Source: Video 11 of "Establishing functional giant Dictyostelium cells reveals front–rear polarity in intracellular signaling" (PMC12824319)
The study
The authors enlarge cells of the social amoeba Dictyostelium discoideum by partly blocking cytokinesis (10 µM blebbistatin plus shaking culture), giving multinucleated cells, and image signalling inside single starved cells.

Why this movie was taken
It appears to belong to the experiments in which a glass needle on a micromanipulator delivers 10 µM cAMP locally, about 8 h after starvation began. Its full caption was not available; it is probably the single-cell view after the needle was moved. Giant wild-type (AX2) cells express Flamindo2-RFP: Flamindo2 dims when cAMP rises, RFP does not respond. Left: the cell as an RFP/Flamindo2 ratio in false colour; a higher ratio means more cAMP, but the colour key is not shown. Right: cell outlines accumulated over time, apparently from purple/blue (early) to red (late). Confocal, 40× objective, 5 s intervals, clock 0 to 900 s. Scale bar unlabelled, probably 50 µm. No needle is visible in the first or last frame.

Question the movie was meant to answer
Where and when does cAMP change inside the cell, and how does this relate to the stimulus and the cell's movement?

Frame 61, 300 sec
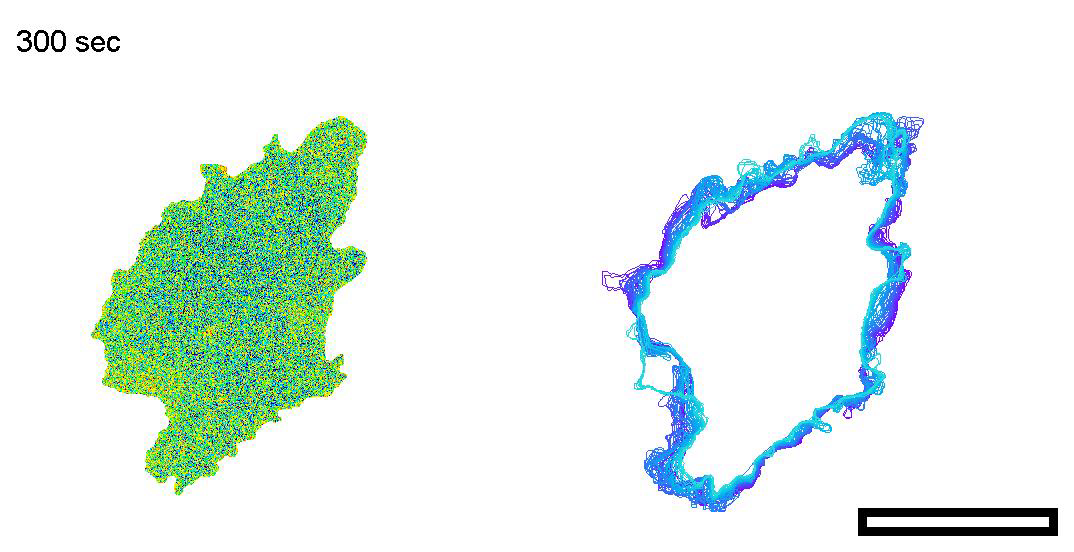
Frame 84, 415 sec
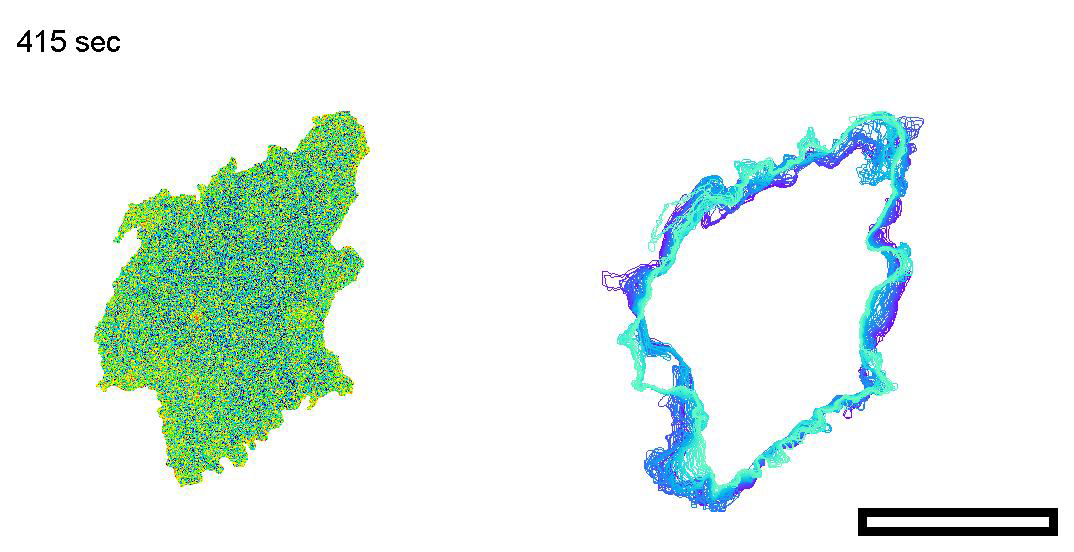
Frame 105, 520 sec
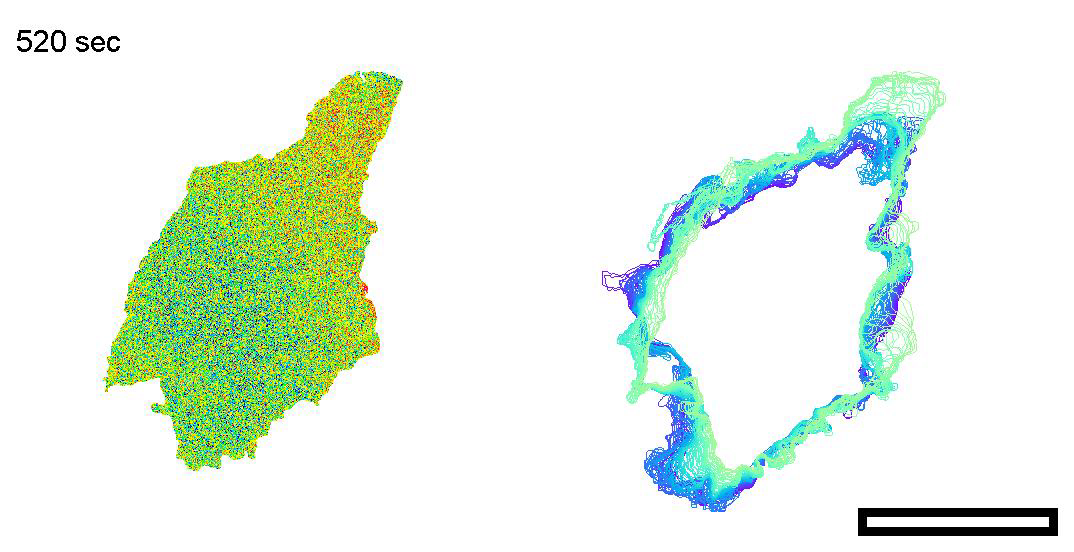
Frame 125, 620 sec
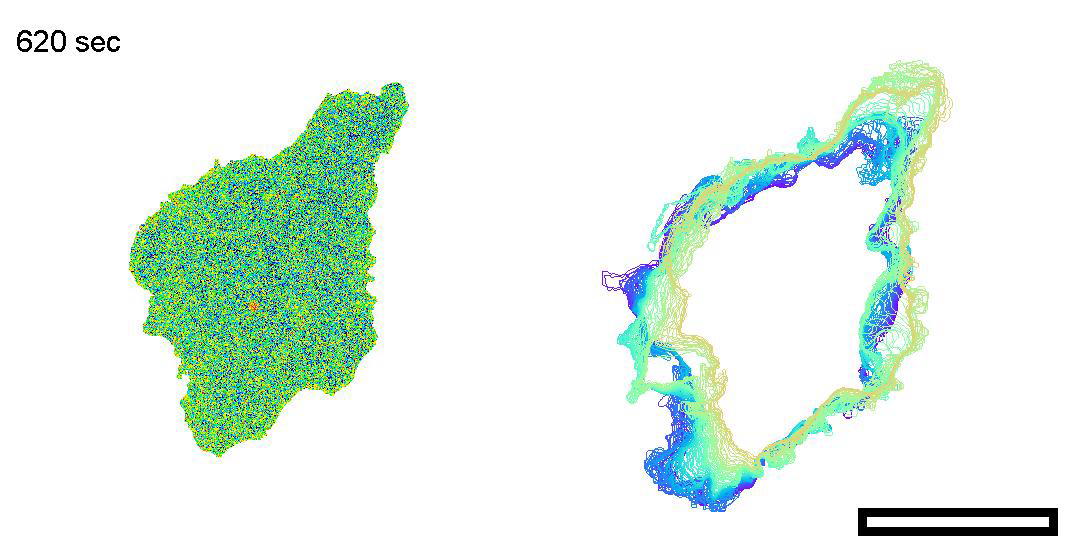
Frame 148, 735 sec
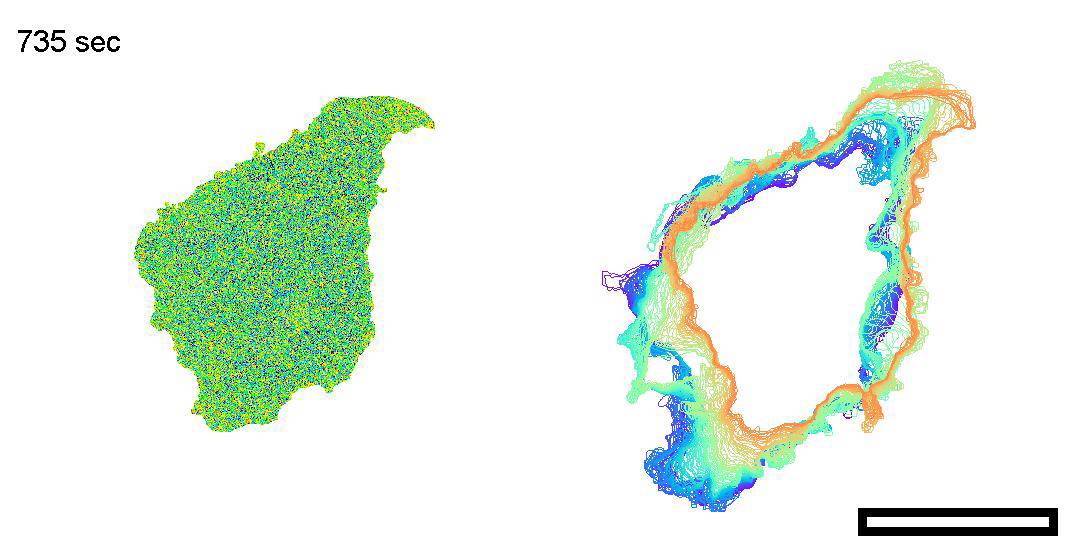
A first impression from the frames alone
A low-cAMP cap appears at the lobe tip while cytoplasm a few micrometres behind is near maximum. Frames: by 540 s the tip carries a low-ratio cap against a high lobe, and at 565 s the tip is a small low knob on a still-raised neck. By 590 s the whole lobe is low. Established: free cAMP should even out over about 10 µm in roughly a second, yet this step lasts tens of seconds. Inference: shut-off starts at the initiation site and moves backward, giving the pulse a moving back as well as a front. This needs very strong local breakdown by RegA, restricted diffusion through a narrow neck, or a tip that is not simply continuous with the lobe. A thick rounded knob, an adjoining neighbour or a local pH rise could mimic it.

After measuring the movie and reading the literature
"Low-cAMP tip" is probably a neighbouring cell
In the one giant amoeba examined, the dim cap that seems to form at the tip of its arm is most likely a slice of a touching neighbour that slipped inside the drawn outline, though no membrane marker was available to prove it.

This rests on one cell and one pulse, and the decisive tests (membrane marker, raw channels, photobleaching) cannot be run on these files.

The giant cell extends a lobe toward a needle releasing cAMP; a cAMP pulse fills the lobe and spreads back. The first reader saw a low cap at the tip from about 520 s and proposed that shut-off starts there and moves backward.

The cap exists in the pixels in 9 of 10 frames between 105 and 114. In frame 107 it nearly vanishes and the tip turns flat. That suggests a changing outline, so I turned to Video 10, the uncropped view of the same recording with the needle marked.

There, a separate cell or clump sits at the needle, with a gap from the lobe at frames 60 and 84 and contact from about frame 92. The two movies register to within 1 px in 16 of 16 frames. A ratio step stands at 22-26 px along the lobe axis in all 19 frames from 92 to 110, and the strip just beyond it stays low while the lobe rises and falls. In frames 92-104 the single-cell outline ends at 14-30 px; in frames 105-114 it reaches -2 to 10 px, and the cap appears. The low zone was thus there before the cap. The best reading is that the outline took in 2.5-5.5 um of the neighbour. That the step is a cell boundary is inferred.

Some measurements sit less well. The step reads 7 px (1.7 um) nearer the tip in Video 11 than in Video 10. The strong correlation between overhang and cap (rho -0.96) would also arise if a true tip were growing. Fusion after contact is not excluded.

Does the lobe itself shut off from its tip? The rise clearly travels, over about 30 s. The fall shows no overall trend (0.001 s/px, -0.045 to 0.055). Yet the bin nearest the tip falls 8-11 s before its neighbours farther back in both movies, while the far bins fall as early as the tip. A small front-first lead is therefore neither shown nor excluded.

The paper does not mention the cap (Fig. 4). It does report a cell whose front decays before its rear (Supp. Fig. 10), so front-first decay would not be new. Videos 9 and 4, two other recordings, show no cap in the frames viewed.

Conclusion: most likely an outlining artefact at a cell contact in this one movie. The local-breakdown mechanism was not tested directly and is not needed. Practical caution: outlines of Video 11 near the needle in frames 105-114 (about 50 s) probably include another cell.

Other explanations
(1) Real shut-off starting at the initiating tip and moving backward, about 4%. For: the bin nearest the tip (30-46 px) half-falls 8-11 s before the bins at 62 px, in both movies (frame 112.9 against 114.6; 111.2 against 113.5), and the lobe's right edge looks bluest in frames 116-118. Against: the low zone predates the cap and did not rise; bins at 174-190 px fall as early as the tip (113.3; 111.2), and overall slope is 0.001 s/px (-0.045 to 0.055) in Video 11 and -0.004 (-0.071 to 0.053) in Video 10. This excludes a fall as slow as the rise, not a difference of up to about 10 s over 170 px. (2) Lobe and neighbour joined, with a barrier at the junction, or a tip that is part of the lobe's own cell, about 5%. For: no gap after contact. Against: separate bodies before it. (3) Optical effect of the needle, thickness or pH, about 3%. For: a blue-green patch lies beside the needle mark in Video 10, so needle optics may lower the ratio there. Against: that patch is mostly to the right of the outline. (4) Noise or compression: rejected; 9 of 10 frames, and both movies.

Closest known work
Nearest, opened: PMC12824319 (source; text passages, Fig. 4, Supp. Figs 10-11). Same: cAMP rise from the stimulated or leading side; decay sometimes beginning at that same side. Differs: no cap, no outline caveat. PMC5391016 (opened, passages): phosphodiesterase makes local cAMP minima at single-molecule scale in mammalian cells; same mechanism idea, other organism and scale. PMC11988041 and PMC6478855 (abstract openings only): Dictyostelium phosphodiesterases; cAMP waves between cells. Left as new: nothing biological; only a caution about the outlines of this one movie.

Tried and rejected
Full-movie kymograph gave no output; repeated for frames 86-123. First registration by mask overlap (scale 1.06) replaced by outline fitting, then checked frame by frame. Backward-moving shut-off along the lobe: not found at the resolution given, with the travelling rise as positive control (frame 92.5 at 60 px to 98.9 at 180 px in Video 11; the far bin at 270 px, weak amplitude, breaks the order in both movies at 97.2 and 97.7). Weak far bins of the fall are also scattered (240 px: 115.0 in Video 11, 109.8 in Video 10). My first version overstated this as agreement everywhere. Tip caps in Videos 9 and 4: none seen.

